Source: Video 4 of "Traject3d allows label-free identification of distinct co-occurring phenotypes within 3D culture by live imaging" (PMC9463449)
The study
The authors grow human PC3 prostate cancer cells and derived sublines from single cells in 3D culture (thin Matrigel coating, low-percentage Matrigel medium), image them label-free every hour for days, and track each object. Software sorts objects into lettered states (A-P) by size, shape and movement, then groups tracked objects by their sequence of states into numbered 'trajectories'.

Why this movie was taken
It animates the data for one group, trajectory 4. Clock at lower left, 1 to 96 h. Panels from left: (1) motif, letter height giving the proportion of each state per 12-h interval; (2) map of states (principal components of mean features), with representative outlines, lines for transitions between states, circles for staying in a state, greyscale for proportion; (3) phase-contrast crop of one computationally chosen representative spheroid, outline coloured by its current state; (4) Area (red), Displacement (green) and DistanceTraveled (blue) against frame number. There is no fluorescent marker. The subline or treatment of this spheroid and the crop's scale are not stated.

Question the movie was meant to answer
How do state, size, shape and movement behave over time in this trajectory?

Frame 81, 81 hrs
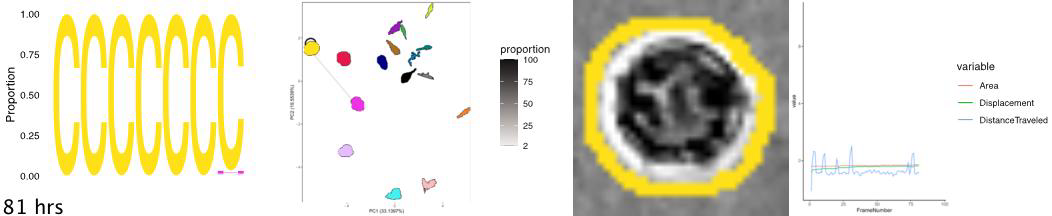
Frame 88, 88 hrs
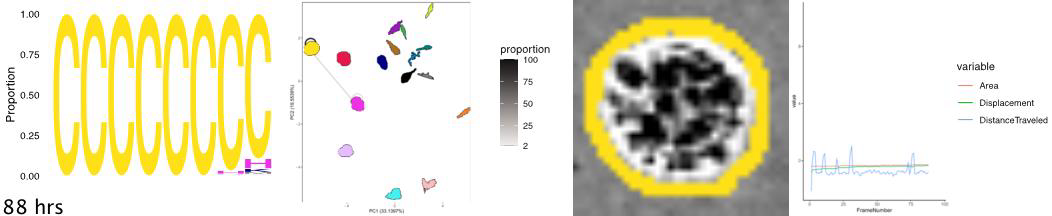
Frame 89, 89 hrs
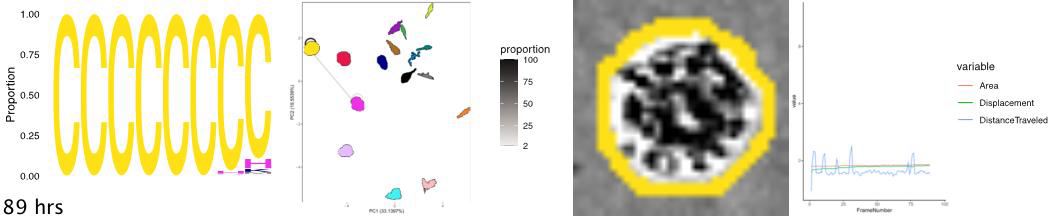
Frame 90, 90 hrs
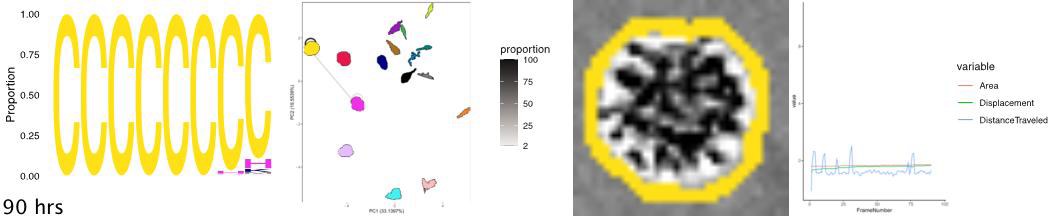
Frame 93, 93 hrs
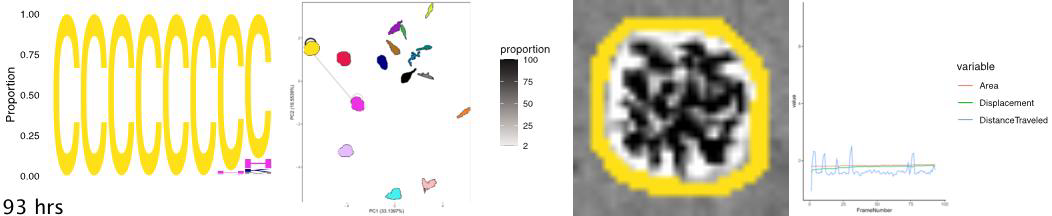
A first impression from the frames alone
A body that was stable for three days breaks into lumps within two to three hours while still classed as C. Frames: the body is compact with a continuous rim at 82-84 h, scalloped at 85 h, and split into high-contrast dark lumps with bright gaps by 86-87 h. The outline, plotted Area, plotted Displacement and state C barely change. Knowledge: apoptotic blebbing or acute loss of cell-cell cohesion can act at this speed. Inference: the state definitions may not register a major change in viability or cohesion, so late C may mix intact and disrupted structures. The earlier notes report no such jump in representatives of other trajectories, which argues against a plate-wide focus change but not against a local one.

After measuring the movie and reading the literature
A lone round object breaks into shifting lumps
In 1 of 6 movies examined, a smooth rounded object of about one large cell's size turned within about two hours into a mass of shifting lumps, which looks like cell death but was not tested with any dye, while the software kept calling it the same state because it deliberately ignores internal texture.

No dye, nuclear stain, z-stack or neighbouring object is available, so the cause below is inferred from one object.

The change itself is real. In 1 of 6 movies measured, the representative object is smooth and round through 84 h, scalloped at 85 h, and a cluster of dark lumps with bright gaps from 86 h to the end. Interior gradient averages 7.96 in frames 1-83 and 12.1 in frames 86-96 without overlap; the step at frame 86 is almost three times the next largest in the movie. Outline area, position and background do not change. Trajectories 1, 3, 5, 20 and 23 show no step then; the largest response in T23 is a visible merger of two spheroids, so the score detects real structural change. It is the step that is unusual, not the level: growing T3 and T23 have higher texture throughout. A local focus slip is unlikely but cannot be closed.

What is it? From the printed bar, the dark body is roughly 26 um across at 1 h and 35 um at 84 h. I saw no lasting cleft, so one enlarged cell is likeliest, but the growth would also allow a division or two without a visible border. Cell death with apoptotic-type blebbing is my leading explanation, about 65%, because similar sudden blebbing marks apoptosis in label-free imaging of other prostate cells (PMC6994697). Non-lethal blebbing, mitotic catastrophe and lytic death remain. Evidence that the lumps keep moving is weak: aligned correlation drops from 0.72 to 0.37, yet it was 0.46 in this object's first 12 h and 0.23-0.34 late in T23 and T3. Shrinkage or rupture was not seen. Treatment is unknown; the pooled data include docetaxel and cabozantinib samples.

Two parts of the first reading change. The flat Area and Displacement curves are trajectory means. And the unchanged label is expected: features are size, shape and movement, with texture left out because it depends on focal plane; the representative is picked only by its state sequence.

Supplementary Figure 11A prints this object intact at 84 h and disrupted at 96 h, both C, without comment. Searches found no discussion of it; Supplementary Figures 10 and 12 were not viewed as images. The event is real and partly in print, its biology is probably ordinary, and it is one example that a constant C label need not mean an intact object. How common this is in trajectory 4 cannot be told.

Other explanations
(1) Non-lethal blebbing, mitotic arrest or mitotic catastrophe, about 12%. For: size kept, at least 11 h of altered texture. Against: whole body involved, no division or recovery seen. Not excluded; recording ends. (2) Lytic/necrotic death, about 10% (part of the 78% any-death figure). For: blebs can precede rupture. Against: no swelling, ghost or loss of contrast. (3) Loss of cohesion in a small multicellular spheroid, about 5%. For: volume would allow a few cells, lumps are discrete. Against: no separate cells visible before. (4) Local focus change, about 5%. For: one z-plane, and the authors say texture depends on focal plane. Against: background and outline unchanged, an intermediate frame at 85 h, no reversal; no step at 85-86 h in five other movies, but these may be other wells, so they only weigh against a global change. (5) Track swap, splice or display artefact, under 2%: same position, size and background with an intermediate frame at 85 h.

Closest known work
Nearest opened: PMC6994697, label-free quantitative phase time-lapse of DU-145, LNCaP and PNT1A prostate cells; intense blebbing ('dance of death') marks apoptosis, swelling and rupture marks lytic death. Same: prostate cells, label-free, sudden blebbing-like change. Differs: drug-induced, with caspase and PI dyes to confirm the mode; here PC3-derived, 3D, hourly, no dye. Also opened: PMC10563152, phase-contrast detection of apoptotic bodies in nanowells; cites texture and blebbing as cues, and reports many events missed by Annexin-V. Not opened, search abstracts only: PMC11205186 D-MAINS, morphology-based calls of mitosis, apoptosis, necrosis and senescence; PMC10338627 and PMC11527255, enlarged non-dividing polyploid cancer cells, the second including PC3, a lead for this object's identity only. Source PMC9463449 (opened): same object, event not described in the parts read. Left as new: one example in which a state-C label persists across a visible breakup in this scheme; no new biology.

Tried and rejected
Global focus or illumination change: background flat and no matching step in 0 of 5 other movies. Shared DistanceTraveled spikes: by eye near frames 2-30 and 73-77, not 85. Splice/track swap: rejected. Plotted Area as this object's size: rejected, it is the trajectory mean. Raw frame difference as a motion score: inflated by contrast; replaced by aligned correlation, which is itself not specific. Absolute texture as a death score: rejected, growing T3 and T23 score higher. Native pixel size from outline steps: gave only a 2-px resampling grid, so scale came from the printed bar.

